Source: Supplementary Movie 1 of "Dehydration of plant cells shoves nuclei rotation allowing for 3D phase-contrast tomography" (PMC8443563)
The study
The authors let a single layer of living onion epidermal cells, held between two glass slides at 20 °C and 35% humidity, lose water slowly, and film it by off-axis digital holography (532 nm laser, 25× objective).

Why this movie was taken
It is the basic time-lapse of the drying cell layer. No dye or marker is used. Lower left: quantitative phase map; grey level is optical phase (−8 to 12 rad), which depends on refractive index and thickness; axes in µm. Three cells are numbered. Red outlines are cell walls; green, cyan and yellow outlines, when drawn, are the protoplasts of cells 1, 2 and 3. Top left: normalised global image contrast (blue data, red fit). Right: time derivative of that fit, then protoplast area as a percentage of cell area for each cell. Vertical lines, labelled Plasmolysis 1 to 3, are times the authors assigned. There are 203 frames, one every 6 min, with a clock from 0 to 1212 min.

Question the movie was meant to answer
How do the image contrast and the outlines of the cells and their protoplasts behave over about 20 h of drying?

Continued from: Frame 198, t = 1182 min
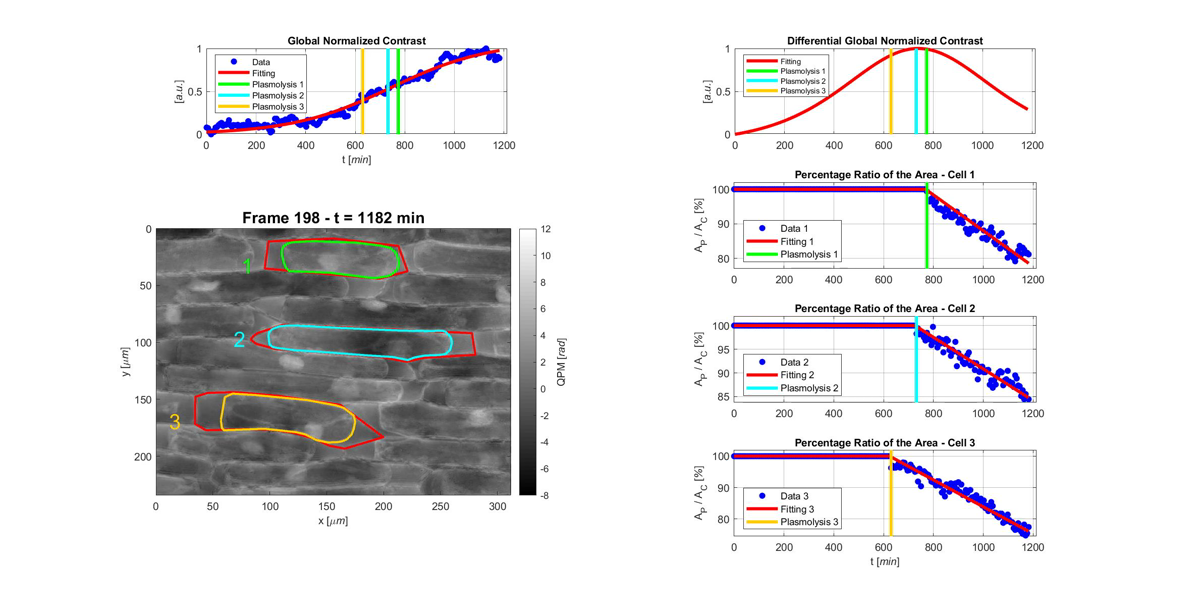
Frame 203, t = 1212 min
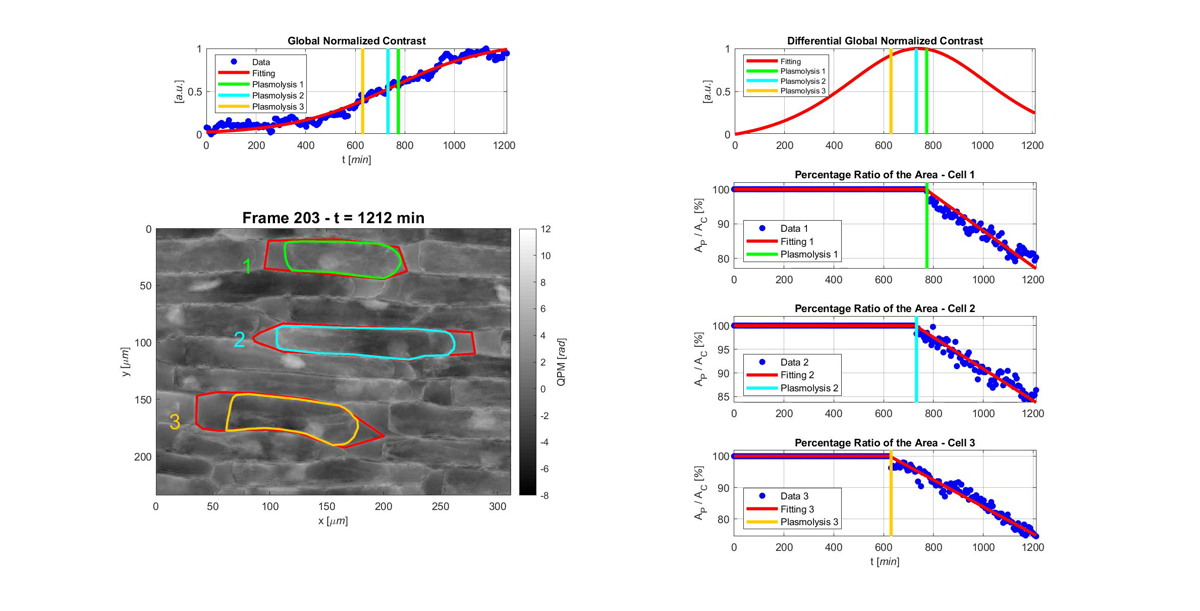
The protoplasts are still plasmolysed and intact as the film ends, and cells 2 and 3 are still withdrawing. Cell 3's blunt-end membrane draws back another 6 µm and its area nears 75% of the wall's, while its other end does not retreat and may edge slightly toward the tapered tip. Cell 2's membrane leaves its tapered tip by about 8 µm more, though its ratio scatters around 85%. Cell 1 stays close to 80%, now above its straight fitted line; it has held near this level for almost two hours, so it may be slowing as its sap concentrates, though noisy outlines cannot establish that.

The walls have kept their shape throughout, so over 20 h drying mainly shrank the protoplasts as seen from above, with detachment in the order 3, 2, 1. Contrast recovers to about 0.95. It began its sustained rise before any visible detachment, and its fitted rate peaked near the later two onsets; this matches plasmolysis in timing but does not prove it as the cause. Strands near cell 3's nucleus still change, suggesting active cytoplasm, but only rehydration could test recovery.

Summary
Turgor presses each onion protoplast against its wall until drying draws enough water from the vacuole; then a stiff wall stays put while the protoplast shrinks inside it. For about 10 h the protoplasts filled their walls while nuclei and strands moved, probably by cytoplasmic transport, although several nuclei also turned together in the first 5 h, which suggests a shared influence. Contrast stayed near 0.1–0.2 until about 450 min, then climbed, perhaps as sap concentrated or surrounding films thinned. Cell 3 detached at its tapered tip at about 630 min, cell 2 by 738 min and cell 1 by 780 min, probably passing zero turgor at different times; unlabelled neighbours detached too. Protoplasts first left corners and end walls, rounded, then shrank lengthwise to about 75% (cell 3), 85% (cell 2) and 80% (cell 1) of wall area by 1212 min, cell 1 changing little after 1100 min. Strands still changed late on, so cytoplasm was probably active, but recovery was not tested. The vacated spaces kept a phase close to that of the sap, so they probably held liquid, which would explain why the walls were not pulled inward.

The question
The movie answers this partly. The outlines are clear: protoplasts match their walls at 0 and 444 min, only cell 3 of the three has detached at 708 min, and all three have shrunk inside largely unchanged walls at 1038 and 1212 min. Contrast follows a roughly sigmoidal rise, from about 0.1 to near 1 around 1130 min, dipping to about 0.9 and ending near 0.95; its fitted rate peaks near 735 min, close to the onsets in cells 2 and 1 but about 100 min after cell 3's. Contrast was rising before any detachment and levelled off while protoplasts kept shrinking, and the spread of phase in the displayed maps shows no matching rise, so the curve does not simply measure plasmolysis or sap concentration. Three cells, drawn outlines and no undried control leave the cause open.

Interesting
1. Protoplasts withdrew unevenly, and the active end could change: cell 3 left its tapered tip first, but later shrank mainly from its blunt end. Local membrane–wall adhesion may decide which end yields. Confidence is high in the pattern, low in the cause. Label the membrane, look for Hechtian strands and repeat plasmolysis in the same cells.

2. Nuclei moved both before and after detachment: one in the cell bordering cell 3 travelled about 50 µm in 10 h, and cell 3's moved about 8 µm toward the tapered end at 792–906 min, against that end's retreat. Cytoskeletal transport may persist in plasmolysed cells. Yet the authors' companion tracking of the three labelled nuclei shows them also sinking in depth over the recording, so shrinkage may carry them. Confidence is high in the movement, low in the cause. Test with actin inhibitors, a viability dye and rehydration.

3. The tissue hardly narrowed: the distance from cell 1's outer side wall to cell 3's fell by only about 1–3%, mostly after 700 min, while cell 3's protoplast lost a quarter of its area. The walls were stiff enough for plasmolysis rather than collapse, at least in the plane seen. Confidence is moderate, because the outlines are drawn and depth is not shown. Optical sections of wall-stained cells during drying would show whether they flatten.

